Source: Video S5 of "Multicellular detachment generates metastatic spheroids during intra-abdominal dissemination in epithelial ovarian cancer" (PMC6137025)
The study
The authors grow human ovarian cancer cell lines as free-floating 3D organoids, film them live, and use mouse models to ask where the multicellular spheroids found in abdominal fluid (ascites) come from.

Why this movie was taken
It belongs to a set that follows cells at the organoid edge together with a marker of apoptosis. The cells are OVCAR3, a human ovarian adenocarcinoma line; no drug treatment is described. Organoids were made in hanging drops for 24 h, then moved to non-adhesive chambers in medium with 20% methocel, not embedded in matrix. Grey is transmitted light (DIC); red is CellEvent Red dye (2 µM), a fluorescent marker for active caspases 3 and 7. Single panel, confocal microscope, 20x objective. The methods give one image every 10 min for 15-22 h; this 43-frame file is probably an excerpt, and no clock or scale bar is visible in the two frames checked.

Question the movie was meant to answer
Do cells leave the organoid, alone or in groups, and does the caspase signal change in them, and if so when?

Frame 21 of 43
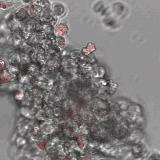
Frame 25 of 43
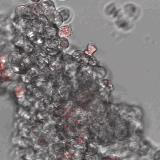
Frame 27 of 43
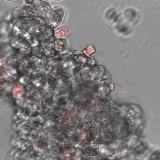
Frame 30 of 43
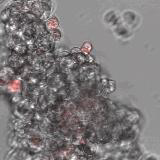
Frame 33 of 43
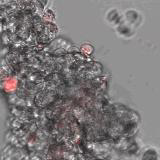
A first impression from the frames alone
CellEvent label rises in two widely spaced phases in two separate cells, and each cell enlarges during the second. Seen: the lobed cell gains label at frames 19-21, stays roughly level, then jumps at frames 34-36 and is wider afterwards. The far-flank body first brightens at frames 7-10, dims at about frames 14-23, then brightens and grows into a large round profile at frames 25-36. In both, the second rise starts roughly 2-3 nominal hours after the first, and the two cells do it at different times, so lamp or display changes do not explain it. Known: apoptotic cells usually shrink, and the CellEvent product persists. Inference: the first phase may be caspase activation in an intact cell. The second may be swelling with loss of compartment barriers, better dye access to DNA or chromatin change, as in secondary necrosis. Movement through focus is the main rival, especially for the far-flank dip.

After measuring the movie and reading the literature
One dying cancer cell brightens in two steps
One of four dying ovarian cancer cells that could be followed lit up weakly with a marker of cell death, stayed level for about two hours, then rounded up, widened and became about four times brighter, which fits (but does not prove) an apoptotic cell losing its membrane seal.

The claim is narrower than first proposed: a two-step rise of the caspase reporter with widening is seen in 1 of 3 cells followed through this movie, and in 1 of 4 when the single cell of Video S3 is counted. What causes it cannot be tested here, because there is no lysis dye and no Z-stack.

Apoptotic cells usually shrink and bleb. If no other cell eats them, they lose membrane integrity, swell and become secondarily necrotic. The rim cell looks like that sequence. It protrudes early as a bright, lobed, unlabelled body and gains weak label at frames 19-22. Its red signal then stays flat for about twelve frames (3685±374, then 4103±524) and rises about fourfold over frames 34-36. Background and the rest of the field do not jump, and neighbouring cells and a free cluster stay equally sharp, so lamp, display and stage focus do not explain it. The cell rounds up from about frame 28 and is wider by 33-34, before most of the red rise. It ends as a pale dome with a bright core at its base. Movement of this one cell in depth remains possible, and its late size could not be measured reliably.

Several measurements went against the claim. The flank body brightens, dims and then ramps steadily from frame 23 to 35; its early signal fluctuates and its DIC flips between dark and bright, so a separate first phase is not shown. The notch cell fades with no second step. The S3 cell fluctuates and stays compact. S4 and S6 have too little label to test it. The fading of DIC texture in the rim cell can largely be reproduced by adding red and recompressing.

The best explanation for the rim cell is apoptosis followed by secondary necrosis. The nominal two-hour delay lies within the 45 min to 3 h reported for other cancer cells, and blebbing followed by ballooning is established. That membrane failure causes the second brightening is inference.

The source paper pictures both states of what appears to be the same cell in Fig. 3a, faint at 340 min and a large saturated ball at 410 min, but scores cells only as dead or alive; Supplementary Fig. S2 has no caspase label. This is one example of a known process, with a reporter behaviour for which title and abstract searches found no report.

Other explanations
1. Movement through focus. Stage focus as cause of A's step: not supported (neighbour and free-cluster sharpness constant). A alone rising or tipping in Z remains possible, since its rim turns from dark to pale at 37-43: about 15% as main cause. For B's early dip: about 65%, though local sharpness around B (11.9-15.1) does not prove it.
2. Lamp, display or gain change: rejected.
3. Clipping and chroma compression: distort red area and hide the true peak, but cannot create a fourfold rise; 9 or fewer clipped pixels in B before frame 30.
4. One apoptosis with continuing caspase cleavage and no lysis: predicts a gradual rise. A is flat for 12 frames then steps, so about 15% for A; it fits B's ramp well.
5. A second labelled body merging with A: no arrival seen in crops of the frames; about 5%.
6. Gasdermin E pores: a mechanism within the best explanation, untested; an abstract reports secondary necrosis without it (PMC12697764).

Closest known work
Nearest, opened: PMC5253725 (passages). FRET caspase-probe films of cancer cells; most shift from apoptotic to necrotic on average 45 min-3 h after caspase activation. Same order and timescale. Differs: drug-treated cells, and a probe that is lost, not brightened, at necrosis. What is left as new: only the stepwise CellEvent brightening with rounding, in one untreated OVCAR3 cell.
PMC5216131 (opened passages): caspase-3 cleaves DFNA5/GSDME; blebbing then ballooning is filmed. Same shape sequence; differs in macrophages/293T, and no stepwise caspase dye in the passages read.
PMC8720079 (opened, passages returned uninformative): abstract, GSDME permeabilises in secondary necrosis.
PMC12697764 (not opened; abstract): secondary necrosis can be GSDME independent.
PMC6137025 (source): see above. Keyword searches found no report of a second CellEvent step, but they match titles and abstracts only.

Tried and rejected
Row-threshold outline widths merged the cell with the organoid and were discarded; circle fits worked in most frames up to 34 and failed from 35. DIC texture loss as a sign of lysis was dropped after the recompression simulation. Local sharpness around B did not prove a focus dip. The first reader's claim that both cells show two phases was narrowed to one.

